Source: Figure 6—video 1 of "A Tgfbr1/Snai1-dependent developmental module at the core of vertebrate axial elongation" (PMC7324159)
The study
The authors compare how mouse embryos build the trunk and then the tail, using gene expression data, mutants and imaging. One mutant is Snai1-cKO, in which Snai1, a known regulator of epithelial to mesenchymal transition, is inactivated in the epiblast with Meox2-Cre.

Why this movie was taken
Stained, fixed Snai1-cKO embryos showed variable Lfng patterns, so the authors filmed a live one. It is the caudal part of an E8.5 Snai1-cKO embryo carrying LuVeLu, a fluorescent reporter of Lfng cycling activity (greyscale, brighter means more signal). Lfng normally cycles in the presomitic mesoderm, which forms somites. Two-photon 3D imaging in culture at 37°C. A title card introduces the first part, time 0 only (z-step 5 µm); the second part is the time-lapse (z-step 10 µm, a stack every 8.5 min), with a clock in h:min:s reaching 6:39:30. A and P mark anterior and posterior. Scale bar in the last frame 100 µm. A control embryo is in a separate movie.

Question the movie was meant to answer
Where is the Lfng reporter active in the caudal part of this mutant embryo, and how, if at all, does the signal change over time?

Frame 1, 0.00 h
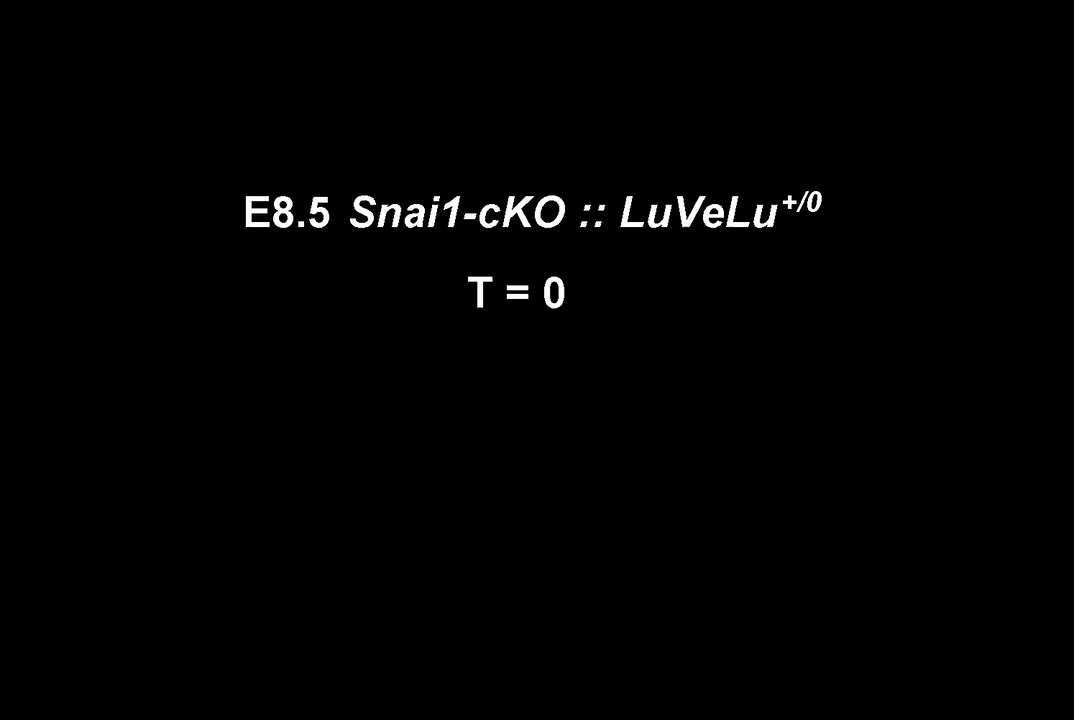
In the caudal end of an E8.5 mouse embryo, epiblast cells at the primitive streak normally undergo epithelial to mesenchymal transition, leave the epithelial layer and supply the paired presomitic mesoderm that later segments into somites. Snai1 helps drive that exit, in part by repressing E-cadherin. Once in the presomitic mesoderm, cells run the segmentation clock: Notch, Wnt and FGF feedback loops switch genes such as Lfng on and off about every two hours in the mouse. Neighbouring cells stay in step through Notch signalling, so activity sweeps from posterior to anterior and stops where the next somite boundary will form. LuVeLu reports this because its unstable Venus protein and short-lived transcript let fluorescence fall soon after Lfng transcription stops.

Here Snai1 has been inactivated in the epiblast, so the movie asks whether cells that may be unable to leave the epithelium properly still activate the Lfng reporter, where they sit, and whether their activity cycles. Variable patterns in fixed mutants could reflect different clock phases, or simply differences between embryos; only following one live embryo can separate these.

This frame is just the title card for the time-zero stack, so the tissue's state and reporter activity cannot yet be judged.

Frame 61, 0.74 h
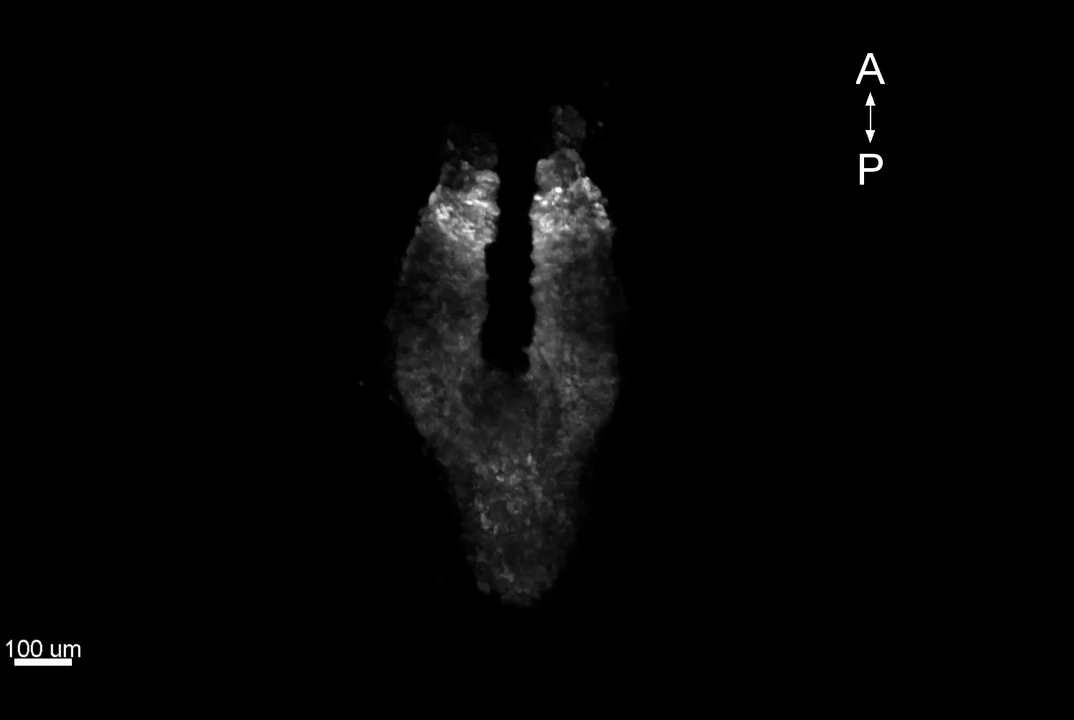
Cells in this mutant have formed two columns of presomitic mesoderm with Lfng reporter activity, so losing Snai1 in the epiblast has not prevented all mesoderm production. Meox2-Cre is active in the epiblast from E5.5, before the streak forms [PMC4038589], so most of these cells probably left by a route that does not need Snai1, although some could have escaped recombination. Earlier work on this mutant describes delayed rather than absent passage of mesoderm through the posterior streak [PMC2650704]. This is still the time-zero stack, with no running clock, so it shows one phase of the clock rather than a change over 0.74 h.

LuVeLu is strongest in a band at the anterior end of each column, just behind dim blocks that are probably the newest somites, where a clock wave normally slows and stops. Behind it the mesoderm is dimmer, especially laterally, with moderate signal further back. The bands match left and right, suggesting the two sides share a phase. Weaker, speckled signal also fills the caudal midline; whether those cells are mesoderm or are still in the streak epithelium cannot be resolved in this view. The unlabelled axial gap probably holds neural tissue and notochord.

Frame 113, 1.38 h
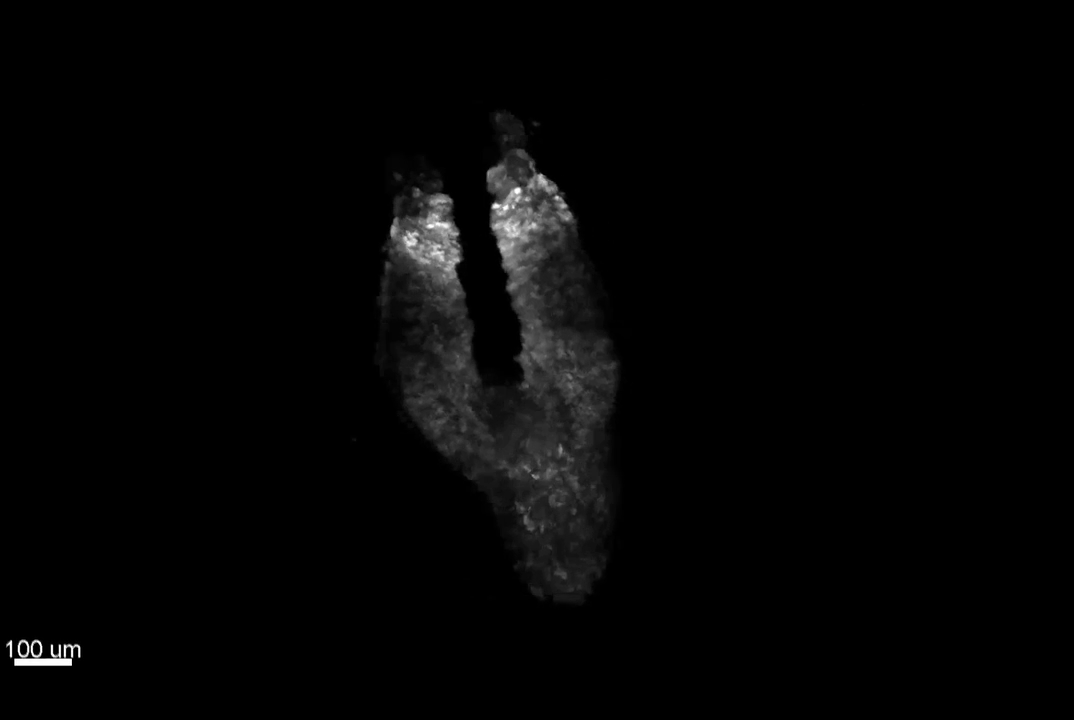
The mesoderm has not changed: this is still the time-zero stack, now being turned to show its depth, so nothing here is growth, bending or clock progress. The individual bright cells in the anterior bands and the caudal speckles keep their brightness and neighbours, as expected if one moment is being viewed from a new angle.

The turn does add anatomy. The anterior columns and the caudal tip shift in opposite directions, so they lie at different depths and the caudal body axis slopes or curves through the stack. The axial gap stays dark from this angle too, supporting the idea that Lfng reporter activity is confined to the paired mesoderm there, with the neural tissue and notochord probably unlabelled. The caudal speckled cells still form one midline population joined to both columns, but this angle does not yet show whether they lie in the streak epithelium or beneath it. Whether the clock cycles remains untested.

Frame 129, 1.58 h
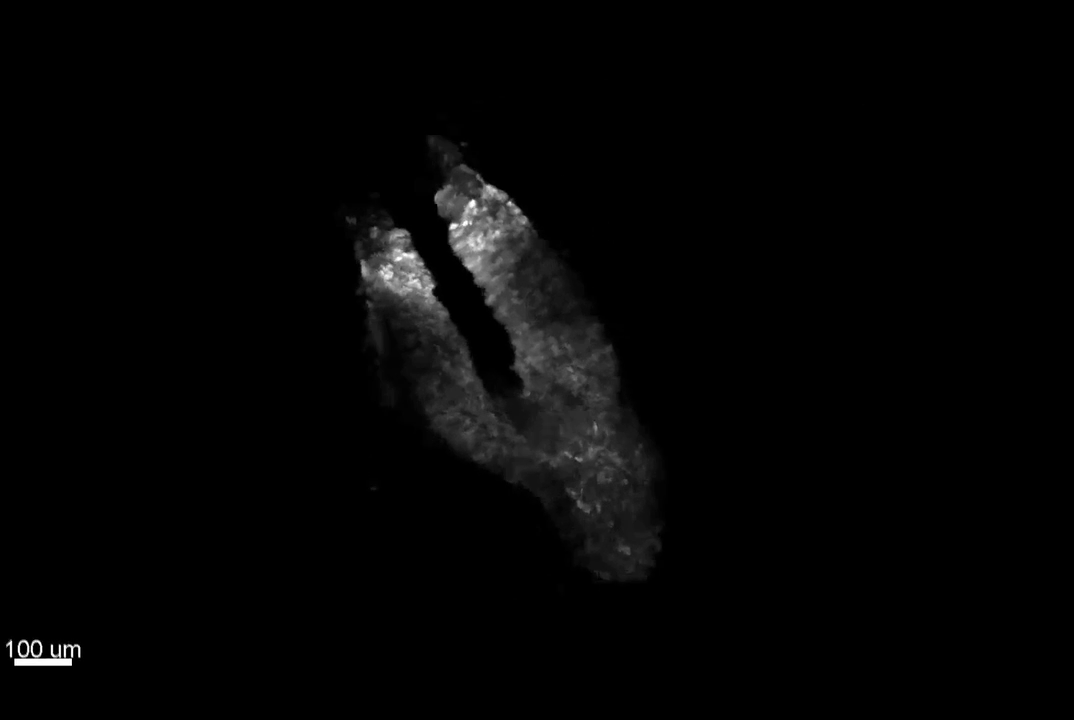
The mesoderm is still held at one clock phase: this is the same time-zero stack being turned further. The bright cells of the anterior bands and the caudal speckles keep their pattern, so the apparent tilt and narrowing of the columns are not tissue movement.

The new angle supports a real regional pattern within the presomitic mesoderm. The dim zone behind each anterior band stays dim and is mostly lateral in both columns, most sharply in one; medial cells beside the axial gap are two to three times brighter and link the band to the moderate posterior domain. The dim lateral cells are probably between waves, with Lfng off and Venus decaying, although signal lost with depth during acquisition would also persist through rotation. A faint strip now separates from the flank of the other column, so it lies at another depth and may be lateral tissue rather than presomitic mesoderm. The layer holding the caudal speckled cells remains unresolved, and cycling is still untested.

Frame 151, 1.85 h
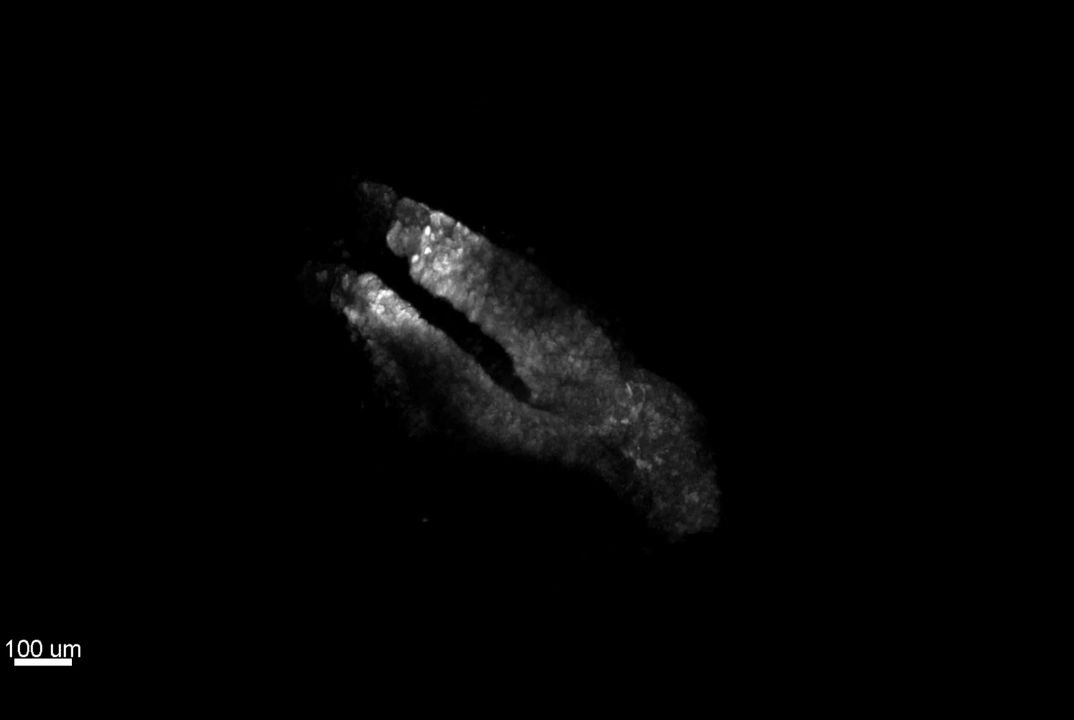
The presomitic mesoderm is still held at one clock phase, because this is the same time-zero stack turned further. The anterior Lfng reporter bands keep their bright cells and the caudal speckles keep their arrangement; the grainier texture that appears late in the turn comes from the display, not from cells changing.

The new angle better separates the caudal end from the columns. The two columns meet in a curved bridge just behind the axial gap, and a step in the flank now marks where the caudal mass begins. The brightest speckled cells cluster near that step, so they and the mass behind them probably sit at a different level from the columns. That would fit cells still held in or near the streak epithelium, as expected if their exit is impaired, but mesoderm piled beneath it would look similar. Without an epithelial marker or a section, this view cannot decide, and cycling remains untested.

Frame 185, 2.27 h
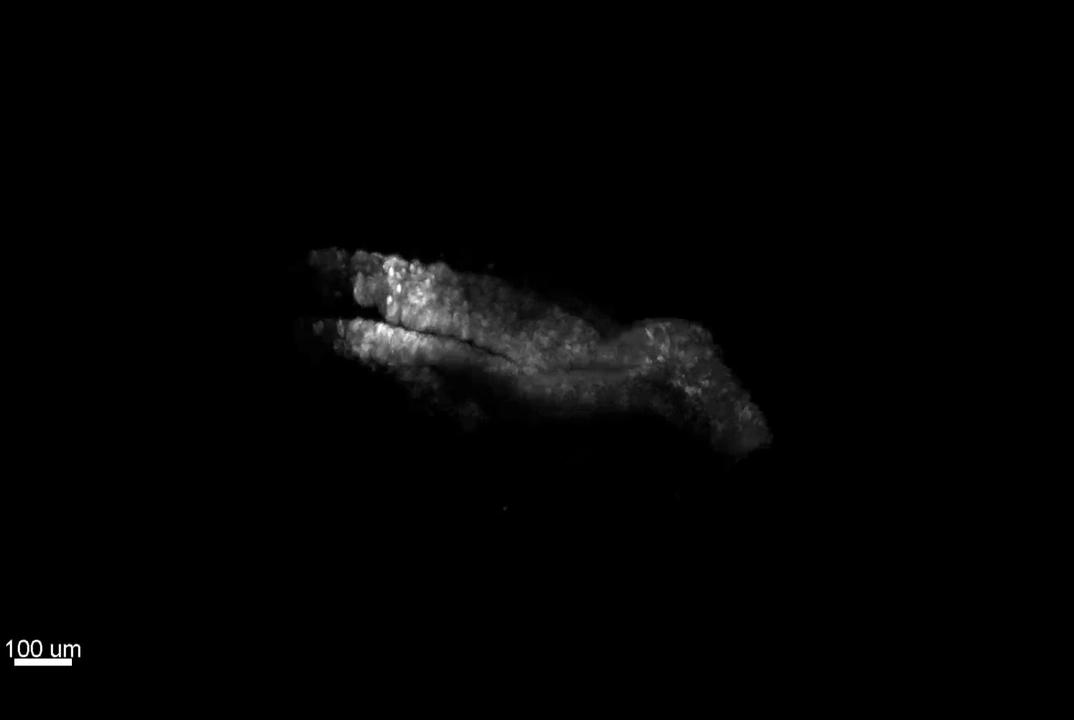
The presomitic mesoderm is still held at one clock phase. The same time-zero stack is being tipped towards a side view, so the axial gap narrows because one column passes in front of it, not because the columns converge. The anterior bands keep their individual bright cells.

The oblique view strengthens the earlier suggestion of a level change. The caudal mass now stands up as a hump behind a notch, then bends away towards the tip, and its brightest speckled cells lie in the hump rather than in the columns. Several look drawn out rather than rounded. Elongated cells would fit an epithelium such as the streak, where cells held back by poor exit could accumulate, but migrating mesenchyme can also be elongated, so the tissue layer stays unproven. Their patchy brightness against dimmer neighbours suggests that reporter activity there varies from cell to cell, unlike the coherent anterior bands. Whether either population cycles needs the time-lapse.

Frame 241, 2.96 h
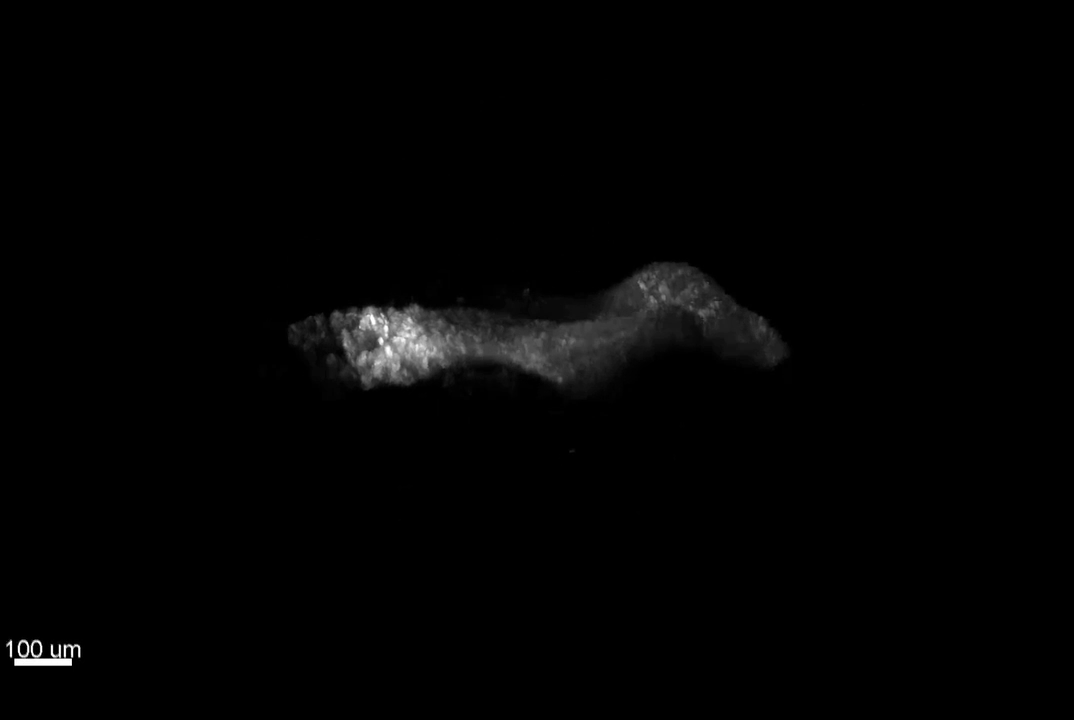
The presomitic mesoderm is still held at one clock phase: the same time-zero stack has now turned almost to a side view. The two columns overlap, which closes the axial gap and makes the anterior Lfng reporter look like one broad domain. Their bands lie at nearly the same axial level, further support for the two sides sharing a clock phase.

Seen in profile, the caudal hump is a real bulge out of the plane of the columns. The moderate posterior mesoderm lies towards the opposite face, and a dimmer bridge joins it to the hump. The speckled cells lie along the arched outer part of the bulge and thin out towards the tip. This matches the study's tissue reconstruction of another Snai1-cKO embryo at this stage, in which a bulge at the same dorsal, caudal place is labelled transient epiblast and presomitic mesoderm runs beneath it to the tip; the wild type there has no such bulge. The speckled cells are therefore probably epiblast held back by poor exit. The darker hollow beneath may be dim mesoderm, unlabelled tissue or lost signal. No layer marker is present in this embryo, and cycling remains unproven.

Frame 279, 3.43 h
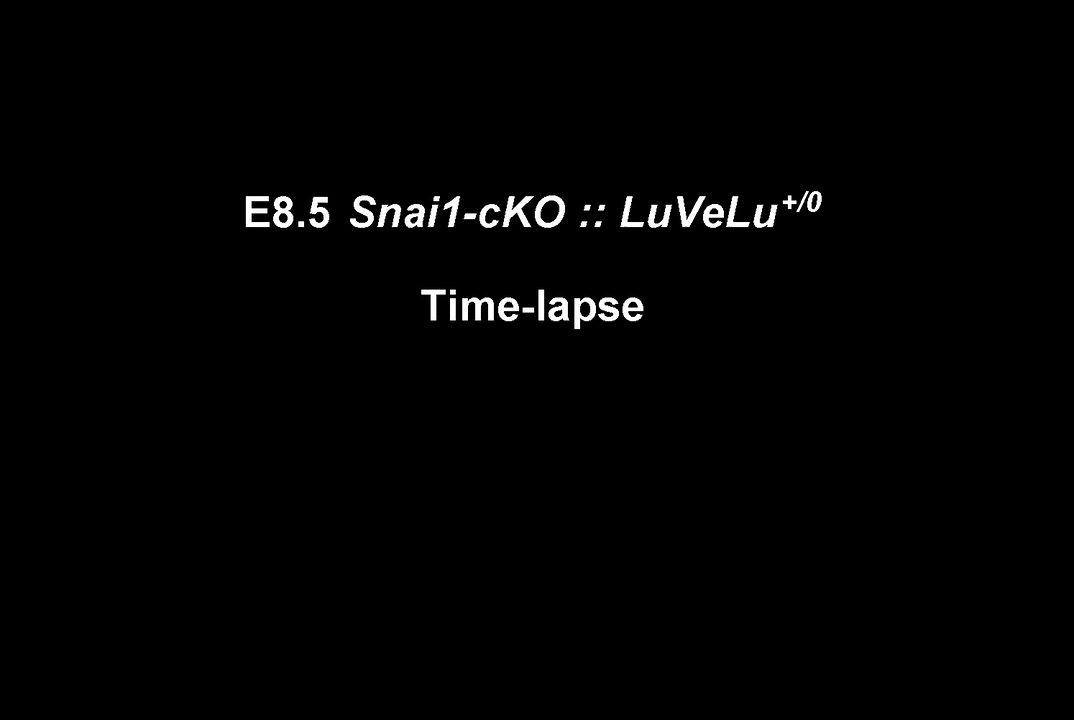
The mesoderm did not visibly change: the time-zero stack ended in its side view, and this title card opens the time-lapse, so no biological time has been shown yet. The anterior-posterior label shown at the end of the stack confirms that the strong Lfng reporter bands are anterior and the speckled bulge is posterior.

The two populations can now be tested separately. If the clock runs in the presomitic mesoderm, the anterior bands should fade as somite boundaries form, while new activity rises posteriorly and sweeps forward. At about two hours per cycle, the 6.6 h recording could hold about three cycles, each sampled about 14 times. The speckled caudal cells could join those waves, flicker independently or stay steadily on; the last two would suggest Lfng expression uncoupled from the mesodermal clock. Timing alone would still not show whether they lie in the streak epithelium.

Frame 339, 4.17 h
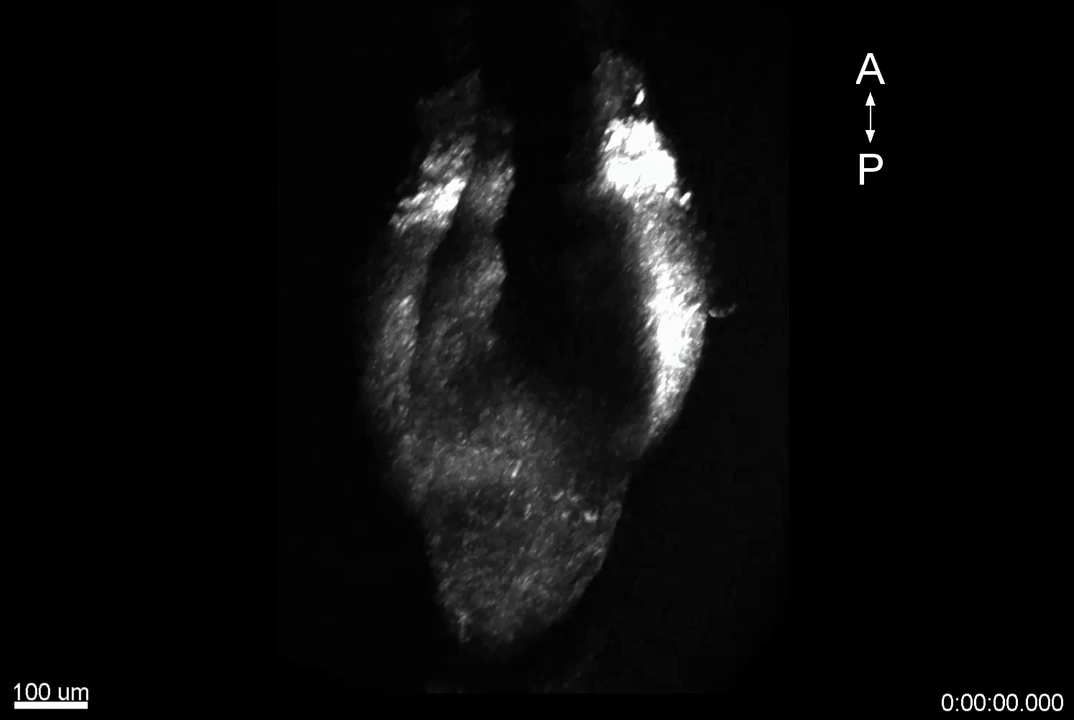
The presomitic mesoderm is at its time-lapse baseline: the clock reads 0:00:00, so differences from the earlier stack probably come from a new view and coarser depth sampling, and cannot be read as cycling.

In each column an anterior Lfng reporter band is separated by a dimmer zone from a second, more posterior domain. This fits one clock wave slowing anteriorly while the next rises behind it, with Venus decaying in between, though fixed regional expression could look the same. Both domains are much stronger in one column. Because the bands lie at similar axial levels, unequal depth or tilt is a likelier cause than a phase difference.

A dark cleft now separates a dim medial strip from the weaker column, so my earlier reading of medial cells as a continuous link within the mesoderm is less secure; the strip may be a separate tissue layer, perhaps the caudal epiblast that overlies the mesoderm. The caudal bulge is active too: its front, where it meets the columns, is about as bright as the weaker column's posterior domain, and further back it is dimmer with scattered brighter cells.

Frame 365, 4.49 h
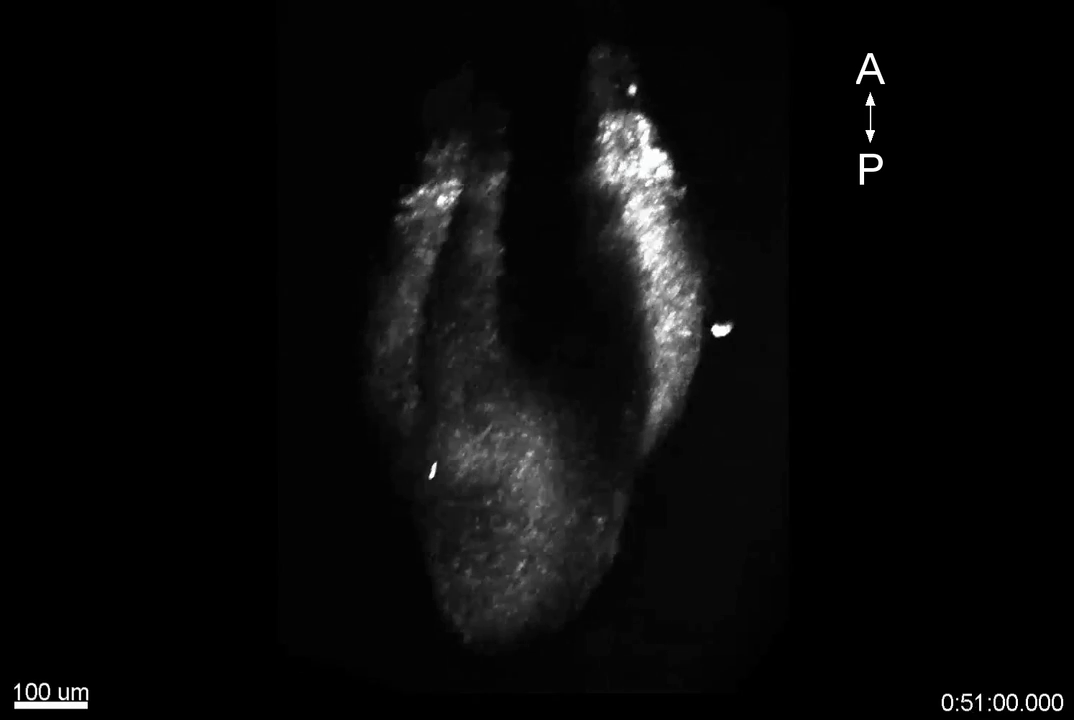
The stronger presomitic mesoderm column now shows the first real sign of a running clock. Over 51 minutes its posterior Lfng reporter domain dims, while the formerly dim zone just behind the anterior band brightens, so the peak of activity moves forward until it almost meets the band. Cells behind the peak have probably shut Lfng off and are losing Venus while cells ahead switch on in turn; the cells themselves need not move. Bleaching alone would not brighten that zone.

The anterior bands fade in place and become patchier, as expected where an older wave has stopped. In the weaker column the posterior domain also fades, but a forward shift is less clear. The medial strip dims and narrows as well.

The caudal bulge behaves differently: its midline gains a little diffuse, speckled signal while the posterior mesoderm dims. This could be the next cycle starting, separate activity in retained cells, or a slight tissue tilt. Less than half a typical cycle has passed, so repetition remains untested.

